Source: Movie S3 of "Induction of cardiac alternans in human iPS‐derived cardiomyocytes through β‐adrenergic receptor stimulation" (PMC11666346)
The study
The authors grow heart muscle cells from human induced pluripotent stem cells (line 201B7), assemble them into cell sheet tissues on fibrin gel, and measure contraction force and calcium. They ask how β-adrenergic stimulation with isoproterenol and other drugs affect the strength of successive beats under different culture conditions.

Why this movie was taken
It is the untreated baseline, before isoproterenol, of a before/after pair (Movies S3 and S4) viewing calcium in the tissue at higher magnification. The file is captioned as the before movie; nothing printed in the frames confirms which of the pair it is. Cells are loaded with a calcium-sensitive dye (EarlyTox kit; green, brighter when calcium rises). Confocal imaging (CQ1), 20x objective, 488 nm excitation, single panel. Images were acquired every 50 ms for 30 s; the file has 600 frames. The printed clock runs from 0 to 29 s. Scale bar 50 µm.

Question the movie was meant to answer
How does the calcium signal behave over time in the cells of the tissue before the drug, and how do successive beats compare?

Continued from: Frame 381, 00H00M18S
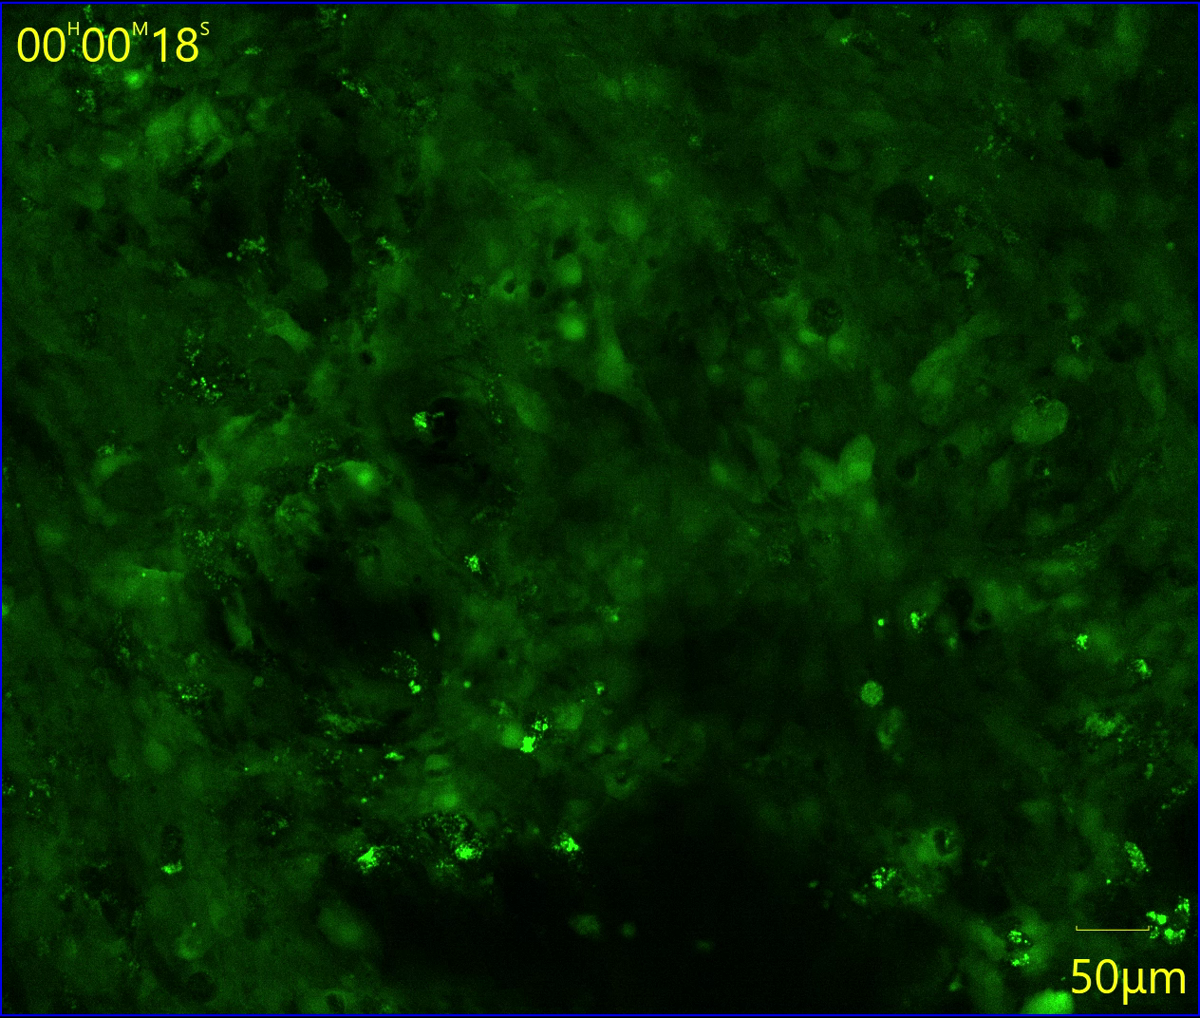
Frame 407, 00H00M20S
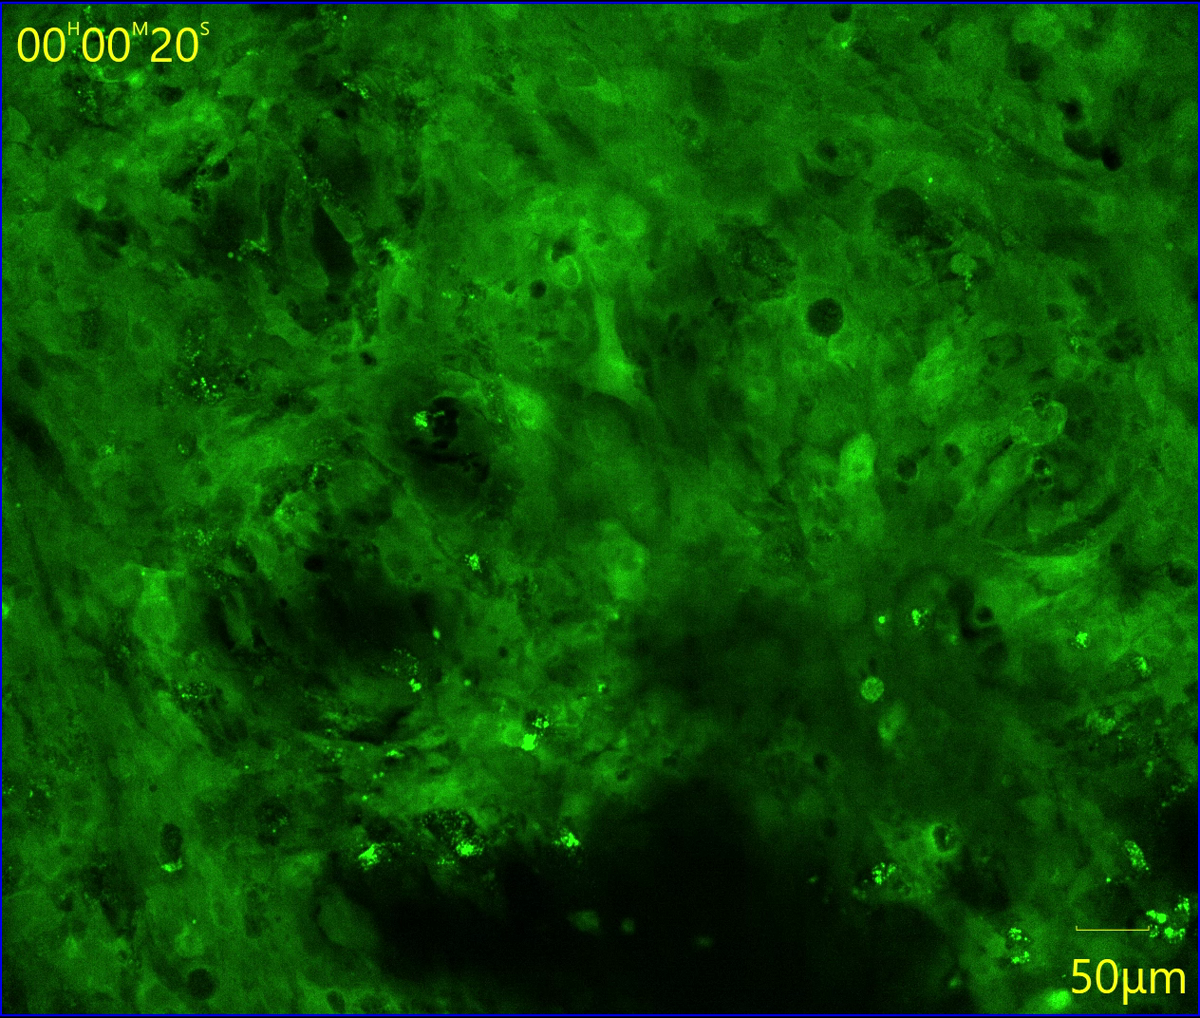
The cardiomyocytes clear their tenth calcium transient, rest, and fire an eleventh about two seconds after the tenth. Cytosolic signal collapses from the shoulder to near its floor within a quarter second, then stays there for roughly 0.9 s without stray flashes before the sheet relights within about 0.1 s. The intervals have been 2.05 s each, steady to within a few milliseconds, about 29 beats per minute, so the stores probably get the same refilling time before every beat.

This frame catches the peak: the two nuclei-sized spots near the centre, and others closer to the gap, are swallowed by brighter cytosol, as expected if nuclear calcium lags. Only the upper cell of the central pair stands out, so the lower one probably rises later. The dark granular cell again stays out.

Odd and even beats can be ranked at their peaks, and they form one smooth decline of about 1-2% per beat with no strong-weak alternation. Movement also changes smoothly but in the opposite direction, reaching about 3.4 µm at the gap's edge.

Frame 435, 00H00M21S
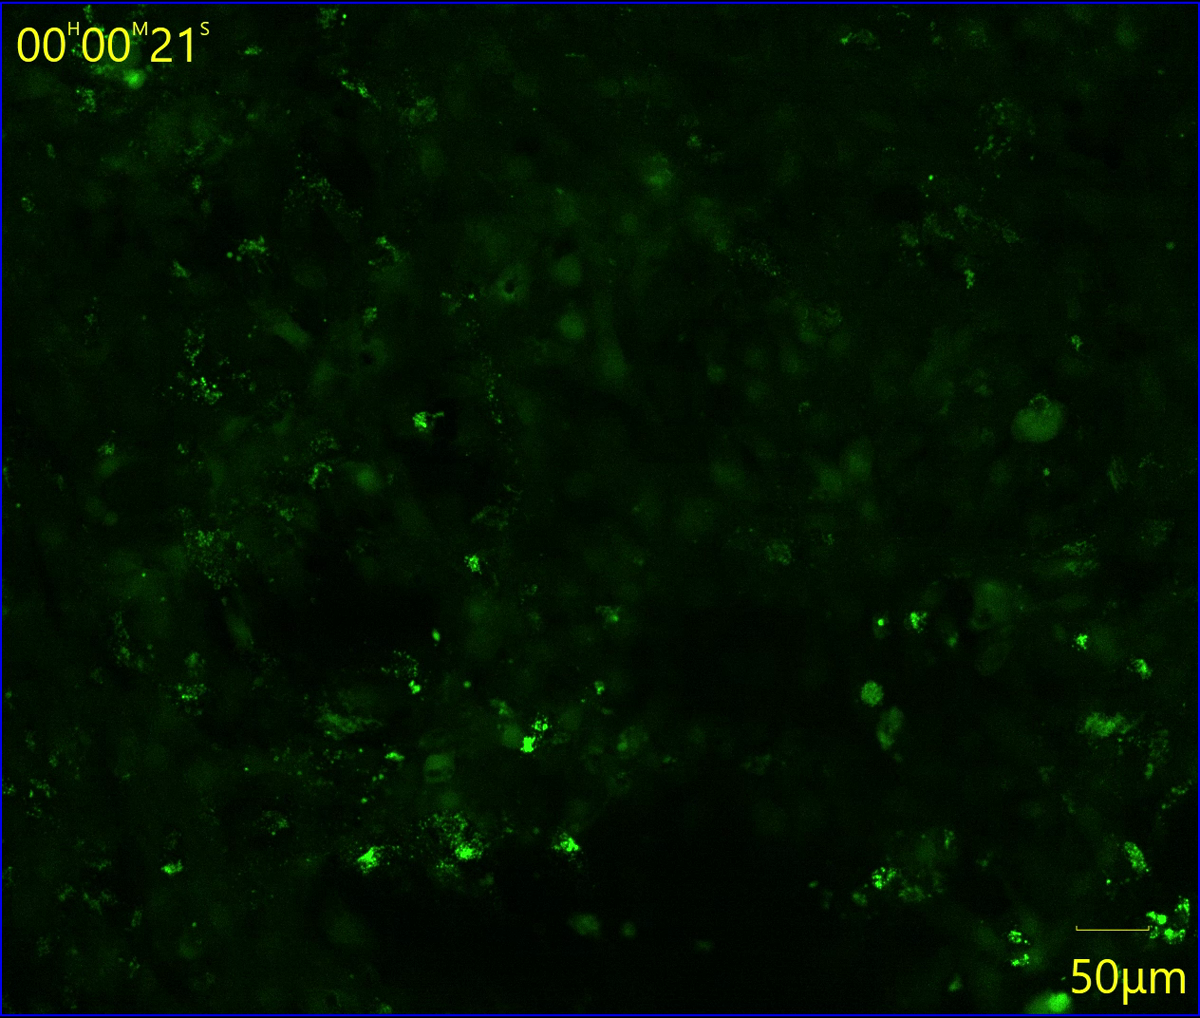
The cardiomyocytes clear their eleventh calcium transient and return to rest, with no twelfth beat yet. Cytosolic signal drops within the first quarter second, declines slowly for nearly half a second, then collapses almost to its floor within another quarter second. Odd and even beats decay alike, as their peaks also match, so release, lingering entry and removal by SERCA and the exchanger show no odd-even change.

The lower cell of the central pair brightens as the surrounding sheet dims, peaking about 0.2 s after the sheet and confirming that it rises later than its partner. Of the two nuclei-sized spots near the centre, one keeps brightening until about 0.3 s after the sheet's peak, while the other peaks almost with the sheet. Both fade well after the cytosol, again fitting slow nuclear calcium.

The dark granular cell glows only faintly at rest. A boxy cell near the gap stays brighter than the resting sheet after the collapse, though it nearly doubles its signal during the beat, so it probably holds more dye and may cycle.

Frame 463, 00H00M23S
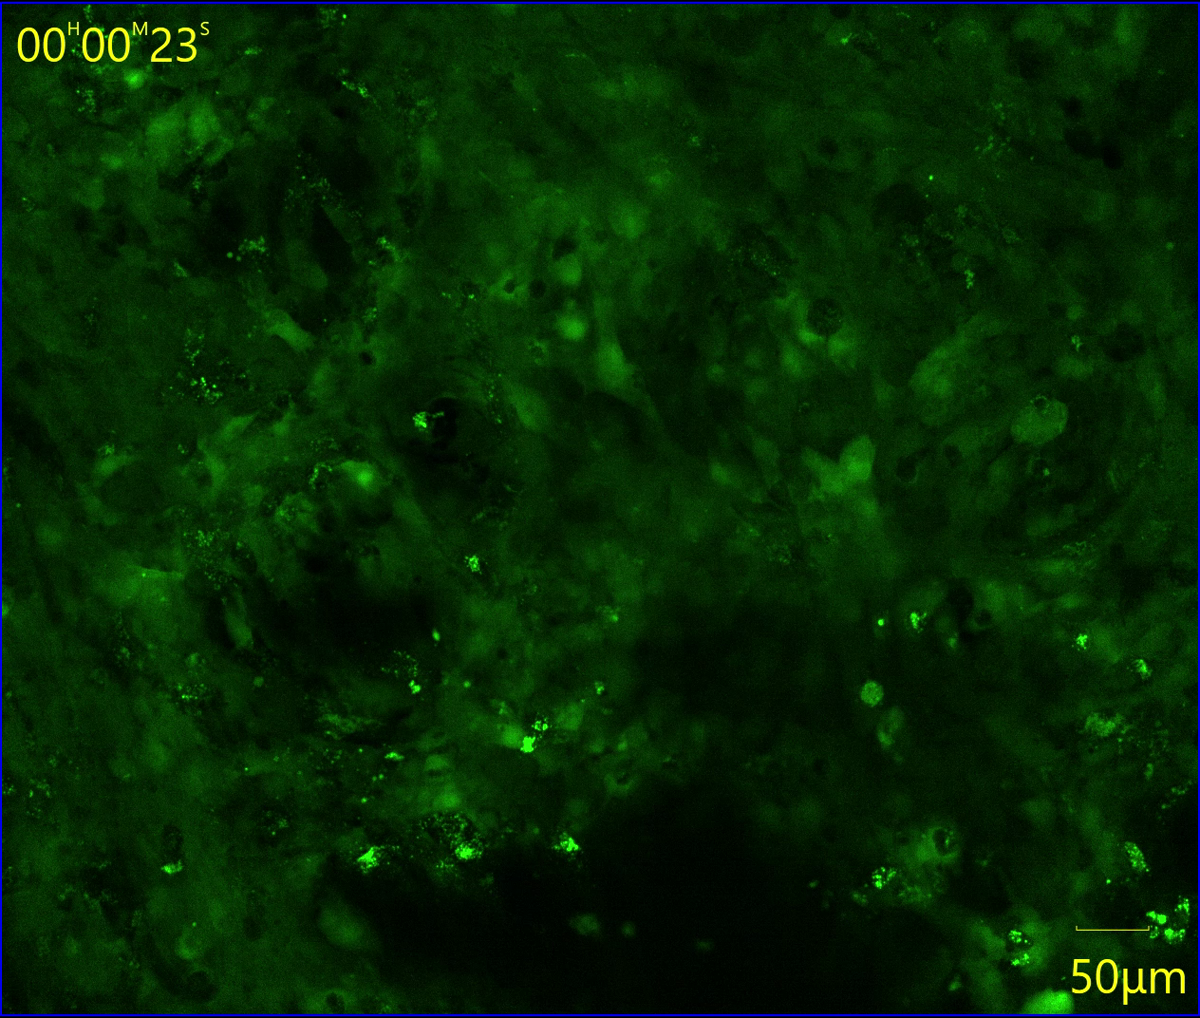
The cardiomyocytes rest for about half a second, fire a twelfth calcium transient roughly two seconds after the eleventh, and are now late on its shoulder. The sheet lights almost everywhere within about 0.1 s without preceding flashes, drops sharply over the next quarter second, then declines slowly for nearly half a second. This matches earlier beats, and the peak is about 1% below the eleventh, so pacing, coupling and release-removal kinetics remain stable.

Near the gap, granule clusters are pulled 3-4 µm at the calcium peak and slide back during the early drop, lying within about 0.3 µm of rest half a second into the beat. The early calcium drop and relaxation therefore coincide. Movement is still unlikely to create the spike, because the early beats dropped almost as steeply when the tissue moved less than 1 µm. The tissue relaxes while the dye still reports about half its peak signal, as expected if that calcium is too low to hold the myofilaments active.

Two nuclei-sized spots near the centre again emerge from the dimming cytosol, and the central pair stays prominent early in the decline. The dark granular cell sits out this beat too.

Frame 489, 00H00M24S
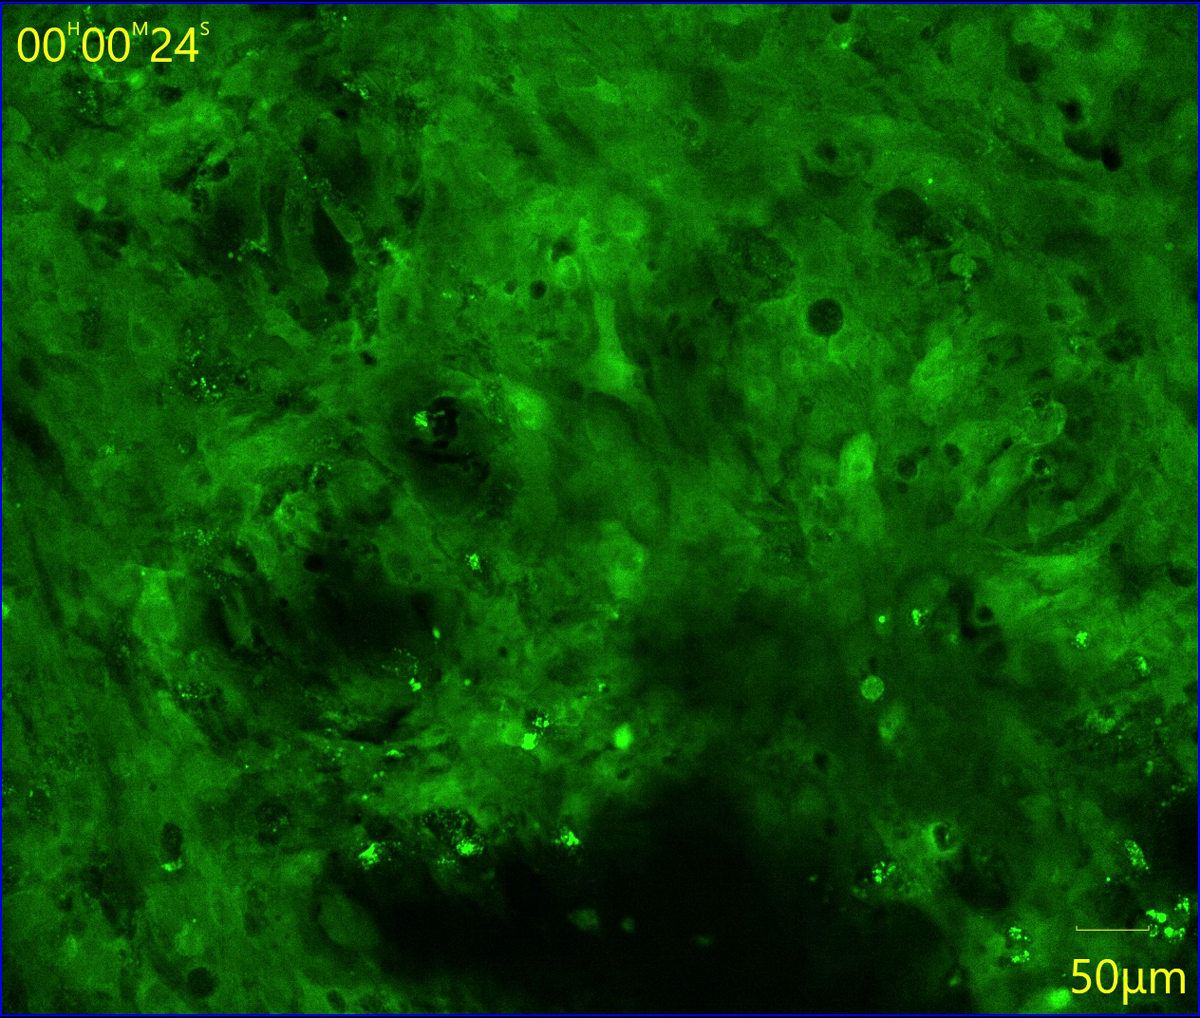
The cardiomyocytes finish clearing their twelfth calcium transient, rest, and fire a thirteenth about two seconds later. Cytosolic signal collapses from the late shoulder to near its floor within about 0.2 s, nuclei-sized spots fade more slowly, and the sheet stays quiet for roughly 0.9 s. It then relights within about 0.1 s, again with no warning flashes, so store refilling and cell-to-cell coupling look unchanged.

This frame is the peak: round spots that outlasted the cytosol now sit inside brighter surroundings, one as a dim centre in a lit ring, and only the upper cell of the central pair stands out. The dark granular cell sits out again. The peak is about 1% below the twelfth, so there is still no alternation, while granules at the gap's edge are pulled about 4 µm.

One small cell near the gap, barely visible at rest, flares far above its neighbours from a compact spot. In earlier beats it rose no higher than they did, apart from a brief second peak in the tenth, so extra dye alone does not explain it. It is probably releasing much more calcium than usual, though the strong contraction could also shift it in focus.

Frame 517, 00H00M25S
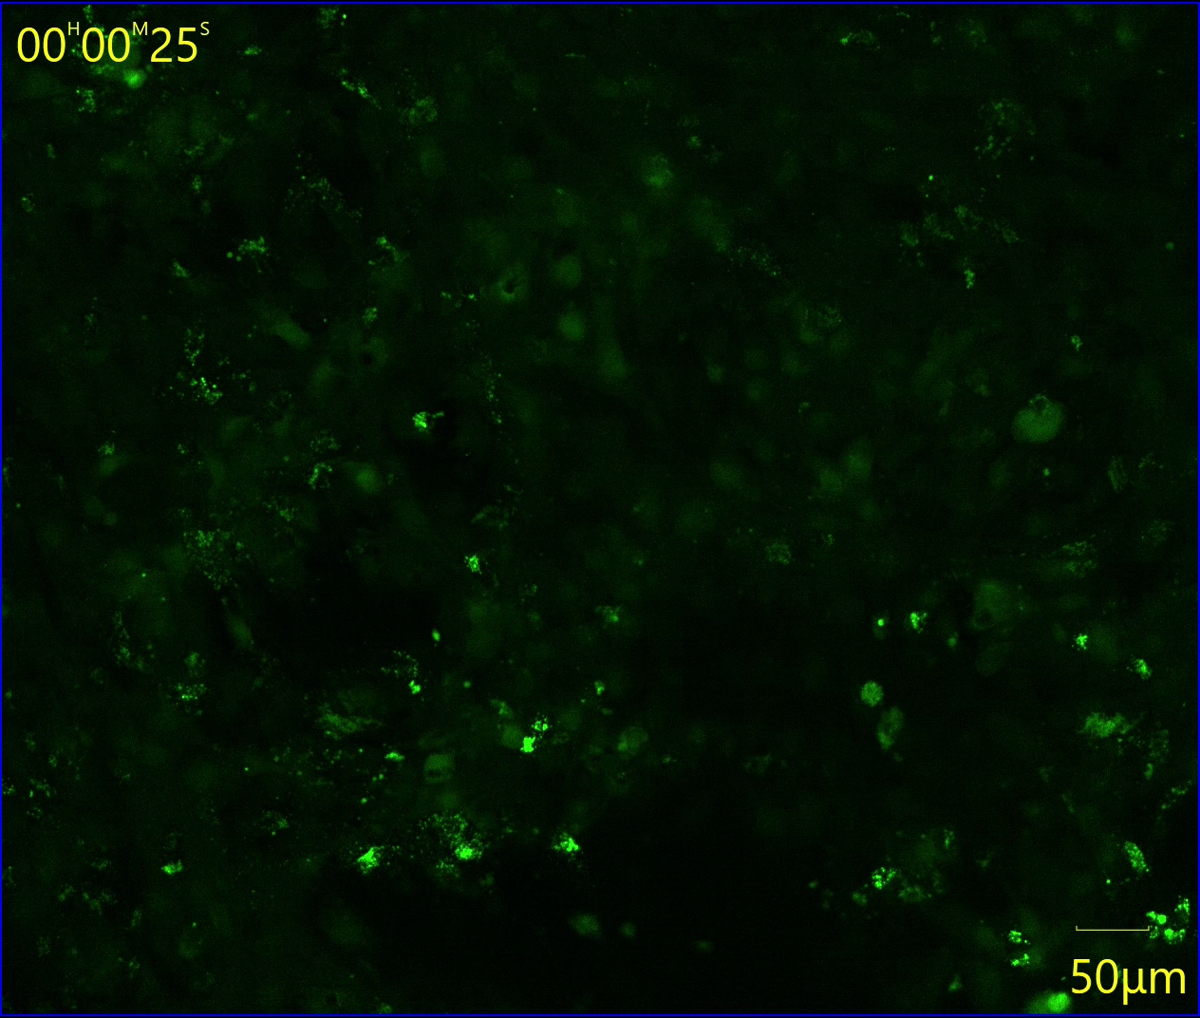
The cardiomyocytes clear their thirteenth calcium transient and return to rest, with no fourteenth beat yet. Cytosolic signal drops within about 0.2 s, declines slowly for roughly 0.4 s, then collapses to near its floor within the next quarter second. This repeats the earlier decays, so release and removal by SERCA and the exchanger show no visible drift.

The small cell near the gap does something the sheet does not. Its signal spreads from a compact spot to fill the cell over about 0.3 s as its neighbours dim, holds for about 0.3 s, then shrinks away as the sheet collapses. Its usual transients follow the sheet, so this is an exceptional event, probably a local wave of store release on top of the shared beat, like the one that ran along the gap-edge process in the fourth. It outlasts the contraction, which is nearly over by the time the cell is full, so movement into focus is unlikely. Its neighbours do not follow, so it triggers no extra beat.

Nuclei-sized spots again outlast the cytosol, and the resting sheet shows no extra flashes.

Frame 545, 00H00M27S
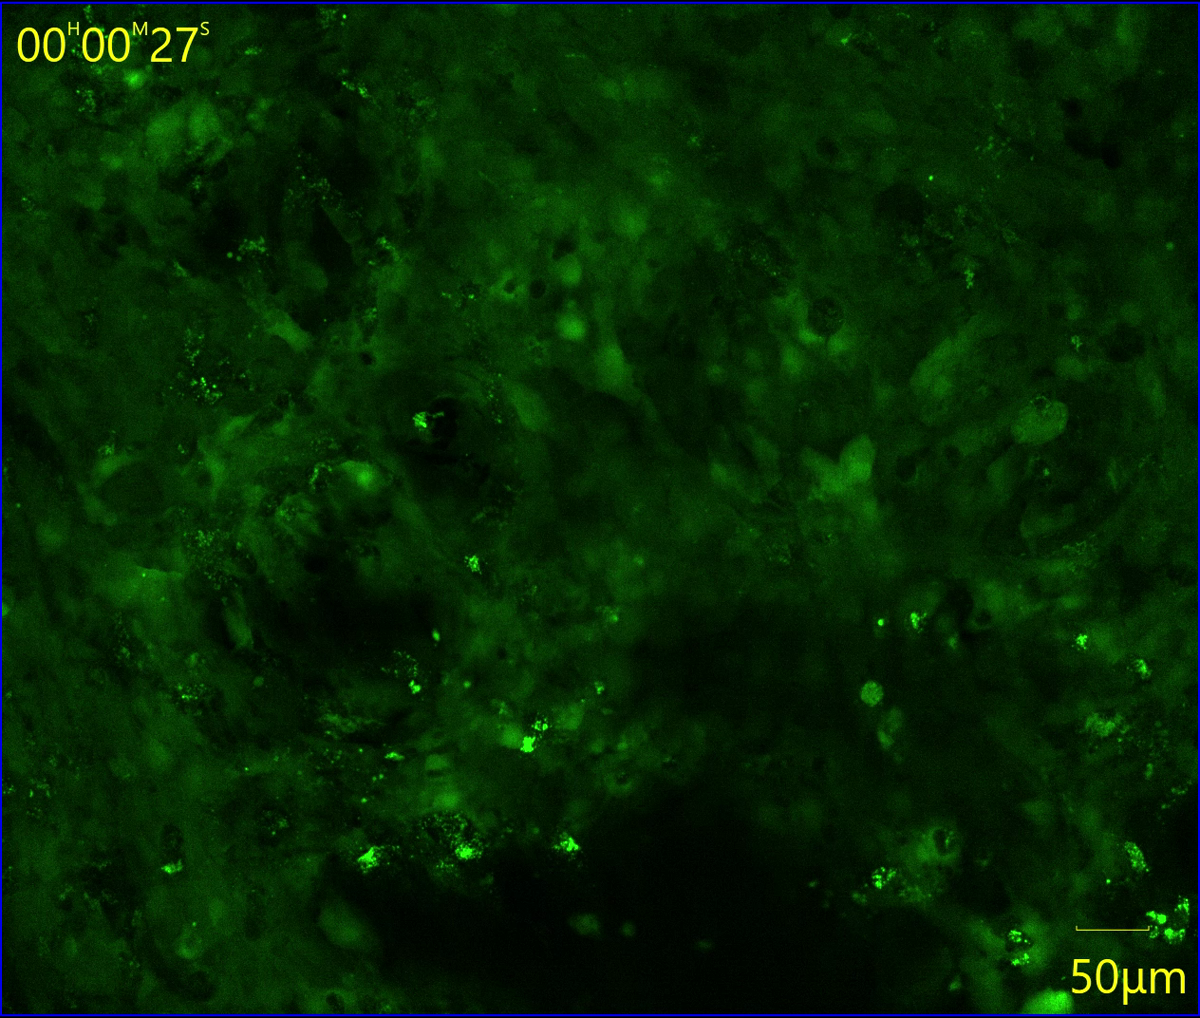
The cardiomyocytes rest for nearly half a second, fire a fourteenth calcium transient about two seconds after the thirteenth, and are now late on its shoulder. The sheet shows no flashes before it lights nearly everywhere within about 0.1 s. It then drops sharply over the next quarter second and slowly over the following half second, much as in earlier beats. The pacing has held, and the peak is about 1% below the thirteenth, so release and removal still recover similarly.

Granule clusters show how the tissue moves. Those at the gap's edge are pulled about 4.5 µm around the calcium peak, those on the far side 1-2 µm, and all are close to their resting places within half a second, while the cytosol is still well above its floor. The cells have therefore relaxed early, as expected if the remaining calcium is too low to activate many myofilaments, but force is not measured here.

The two cells away from the gap that flared in the tenth beat flare again, so extra local release recurs in the same cells every few beats. The small cell near the gap returns to an ordinary transient. The dark granular cell sits out, and the central pair stays prominent as its surroundings dim.

